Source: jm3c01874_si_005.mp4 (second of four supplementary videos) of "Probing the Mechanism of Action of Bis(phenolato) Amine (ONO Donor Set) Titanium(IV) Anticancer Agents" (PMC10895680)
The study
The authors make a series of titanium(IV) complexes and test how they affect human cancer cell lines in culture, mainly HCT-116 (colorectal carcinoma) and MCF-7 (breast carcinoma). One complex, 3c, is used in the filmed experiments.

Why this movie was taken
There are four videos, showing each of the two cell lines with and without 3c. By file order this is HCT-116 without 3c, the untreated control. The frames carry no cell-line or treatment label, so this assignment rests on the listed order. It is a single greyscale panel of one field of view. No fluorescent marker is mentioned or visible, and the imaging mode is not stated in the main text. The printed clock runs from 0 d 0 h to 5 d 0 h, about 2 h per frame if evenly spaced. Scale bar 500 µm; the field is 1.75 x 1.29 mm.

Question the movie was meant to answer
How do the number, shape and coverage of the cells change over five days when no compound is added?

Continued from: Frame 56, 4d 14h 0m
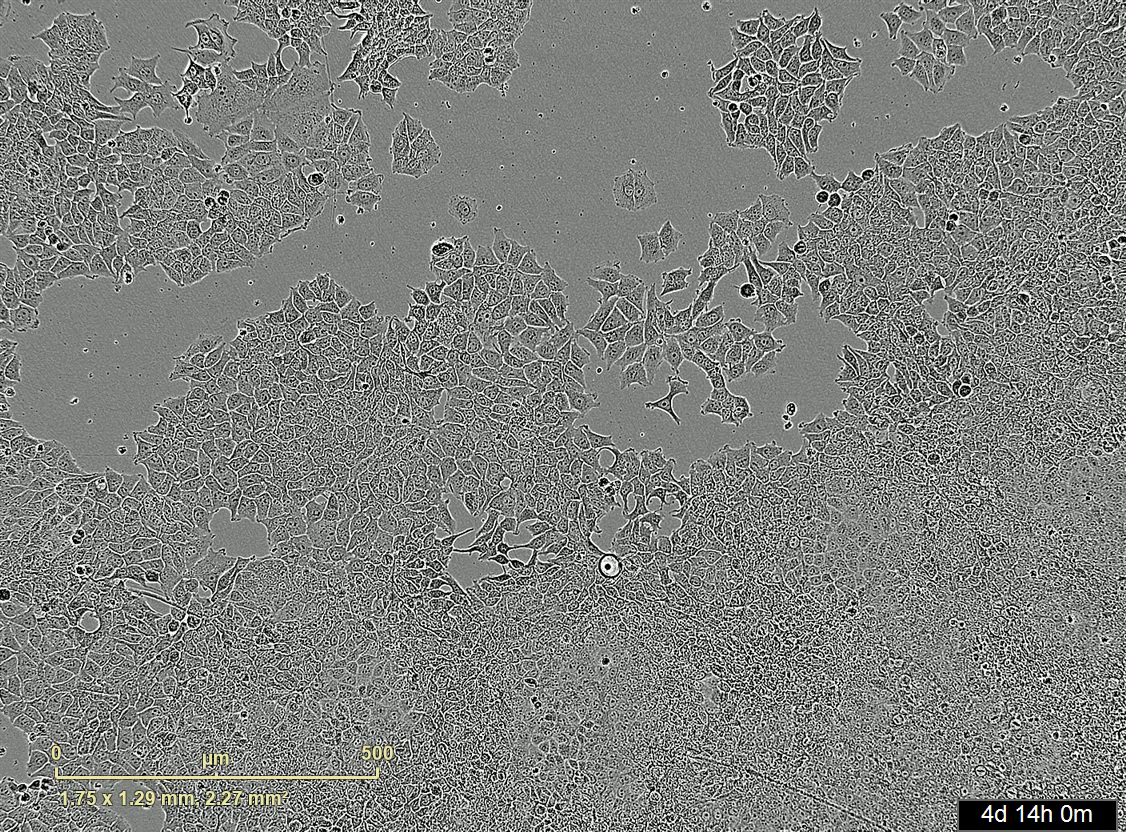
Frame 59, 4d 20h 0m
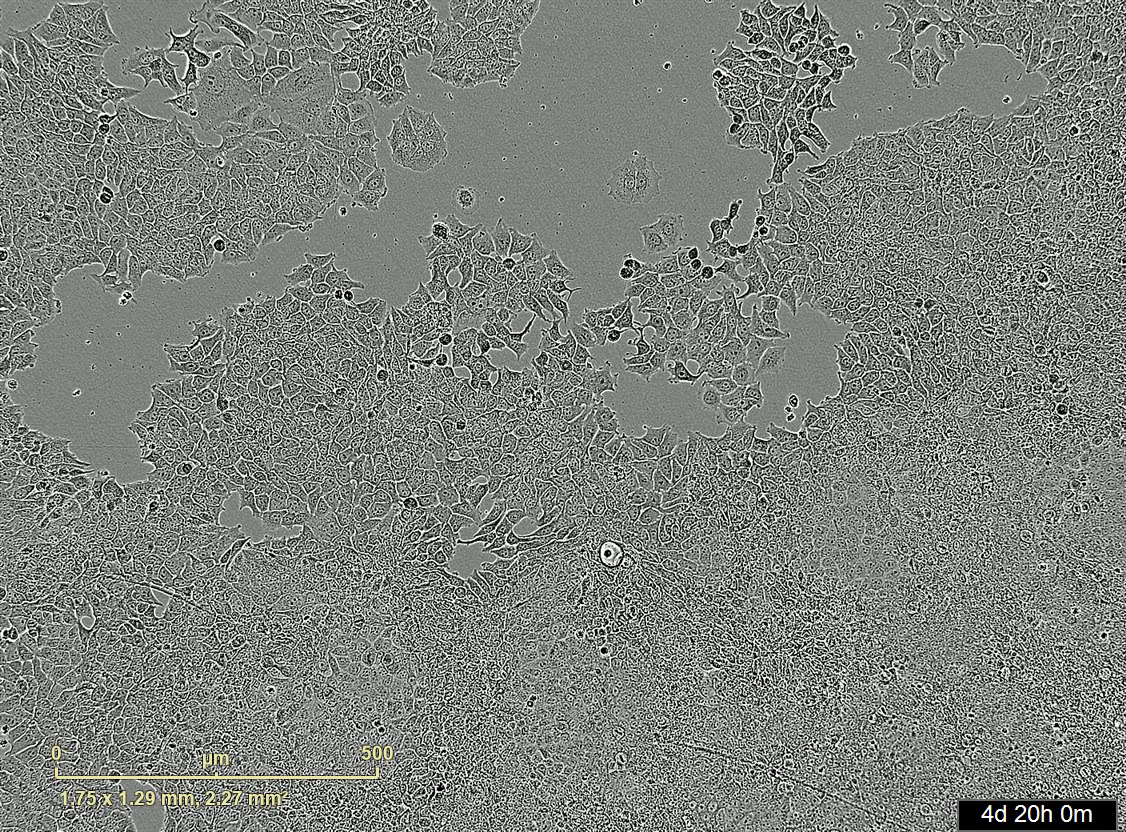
Even this late, division keeps opening the sheet and spreading keeps repairing it, with closure still ahead overall. In the lower-left sheet a patch loosened around many round cells at 16 h and was largely flat again by 18 h, as expected of a brief mitotic wave. The gap beside the dead-looking shell sealed by 16 h, and cells have narrowed the enclosed left pocket to an irregular slit.

Division may also be helping the slow repair at the central column's base: cells just above it rounded at 18 h and are now flat, and the open area there is about half what it was at 4 d 10 h, though thin retracted cells remain. Higher in the column, cells flat at 16 h began rounding at 18 h and have since pulled apart around new gaps; their respreading is pending. The loose colony to its right, dotted with round doublets, met the column by 16 h and has since reached the sheet below, starting to divide the bay.

Both upper-centre divisions produced separate daughters: each pair lies side by side with a clear border between its two nuclei, so cytokinesis appears complete.

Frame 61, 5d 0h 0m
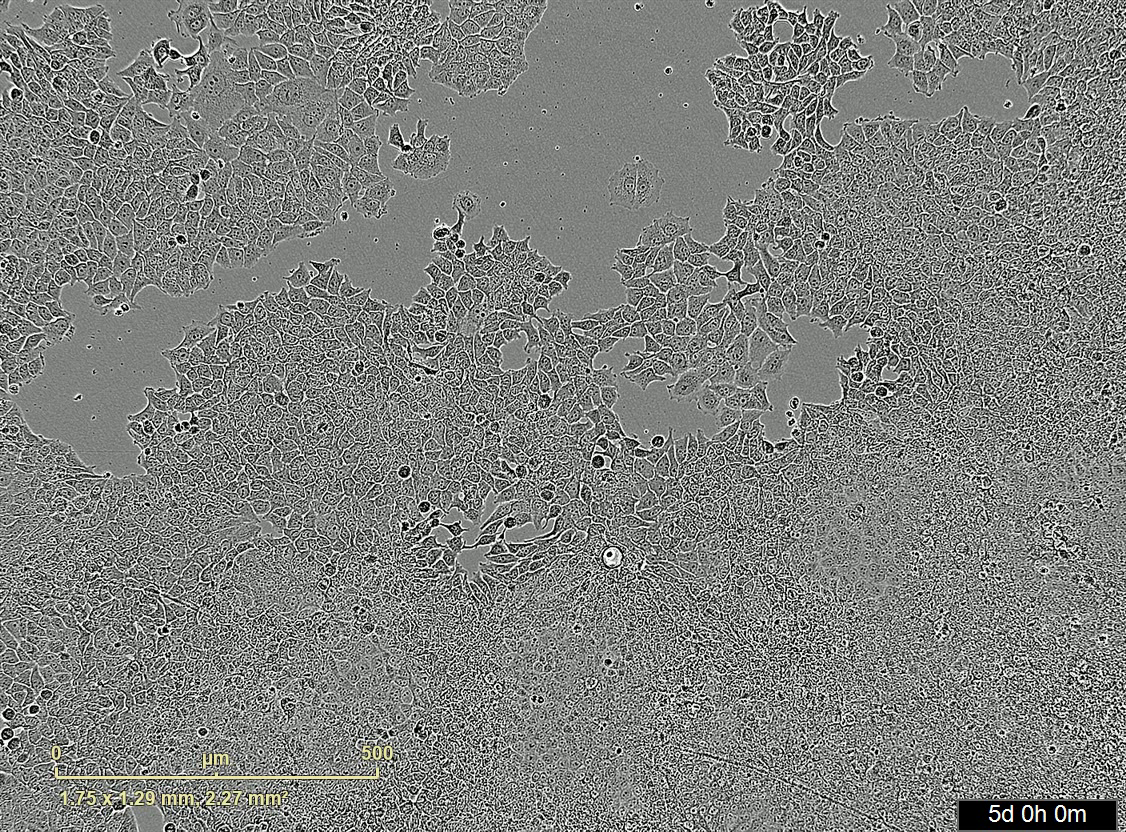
The untreated culture ends with cells over about 84% of the substrate and still dividing, with free space mainly in the upper centre and at left. The central column's pulled-apart cells reseal: a row of round cells lined its upper edge at 4d 22h and is now flat, leaving one main hole, which supports mitosis. The loose colony on its right has also respread, holding its contacts with the column and the sheet below, so the bay is now two separate spaces. The topmost right-hand colony now broadly joins the sheet below, and the left pocket is almost closed.

Repair at the column's base remains slow and incomplete: its open area is less than half of what it was at 4d 10h, but round cells have joined the thin ones and small gaps persist. New rounding beside the right-hand bay has no visible outcome before the movie ends. The upper-centre sisters stay paired along straight borders, and one pair now meets the advancing column.

Over five days, sparse cells became crowded epithelium through repeated rounding, respreading and fusion. Loss of those steps is what an effect of 3c would have to show, although this movie cannot test that.

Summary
These untreated carcinoma cells build a sheet by repeating one cycle: they grip the substrate, spread, round up to divide, then respread beside their sisters. Adhesion through integrins and E-cadherin is known from other work and not shown here. At 0d 0h the cells were sparse and mostly compact. By 0d 16h they had spread, and doublets were becoming paired daughters. By 1d 8h many colonies held four or more cells, and by 2d 0h neighbouring colonies were fusing into polygonal epithelium, first where seeding was densest.

From about 1d 18h, neighbours in a colony often rounded together, loosened their contacts and resealed within 2 to 8 h, though some gaps lasted longer. Lone cells divided too, and some new sisters crawled apart on thin strands. Advancing edges closed bays and pockets from 2d 18h onward, merging most of the lower field by 4d 6h. At 5d 0h the culture was crowded deep in the sheet and still rounding at its margins.

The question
The movie answers clearly for coverage and shape, and partly for number. Cells cover about 7% of the substrate at 0d 0h, 13% at 1d 8h, 26% at 2d 8h, 49% at 3d 8h and 84% at 5d 0h. From 2d 0h to 3d 8h coverage doubled in roughly 26 h. Shape shifts from round or spindle cells (0d 0h) to flat polygons in colonies (2d 8h), then to small, packed cells (4d 6h, 5d 0h), with brief mitotic rounding throughout. Cell number clearly rises, but crowding hides outlines late on, so coverage underestimates it. Death appears limited, with one spread cell near the centre swelling into a vacuolated remnant by 3d 8h, but it was not measured.

The cell line is unsettled: the same footage is deposited as both the second and the fourth video, so it may be HCT-116 or MCF-7, and one line may lack its control. The other two videos, presumably with 3c, look entirely different: cells round up by 0d 16h or 1d 8h, form no sheet, and coverage falls by nearly half over five days. The growth here is therefore a usable contrast, but not a matched control for a named line.

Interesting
Whole groups rounded and loosened nearly together (upper-right cluster at 1d 18h; 2d 8h; the upper-right ring at 3d 8h). One case is traceable: two sisters from a cell that rounded at 1d 20h rounded together at 2d 10h. In other cells, sisters and cousins share cycle length (PMC7018508). Why colonies open is less clear: fly wing cells lose E-cadherin at mitosis, but many cultured human lines keep it (PMC7132200), so shrinking footprints could suffice. Lineage tracking with FUCCI and E-cadherin reporters, comparing related with unrelated neighbours, would separate these.

Two very large cells were sisters, born at 1d 18h. They rounded at 4d 2h and 4d 12h, after about 56 and 66 h against about 14 h for the traced pair, and each then gave two flat cells with a clear border. A slow cycle inherited from the mother is likely; ploidy is unknown. A central cell instead stayed round from 2d 0h to 2d 8h and flattened undivided, which suggests a stalled mitosis. A histone reporter with DNA-content measurement would test both.

The gap at the central column's base opened around 4d 6h, was largest near 4d 10h, and shrank to less than half by 5d 0h without sealing, while other openings closed sooner. Weak junctions, high tension or altered substrate could slow it; I am unsure which. E-cadherin and phospho-myosin staining, laser ablation, and replating on fresh substrate would distinguish them.

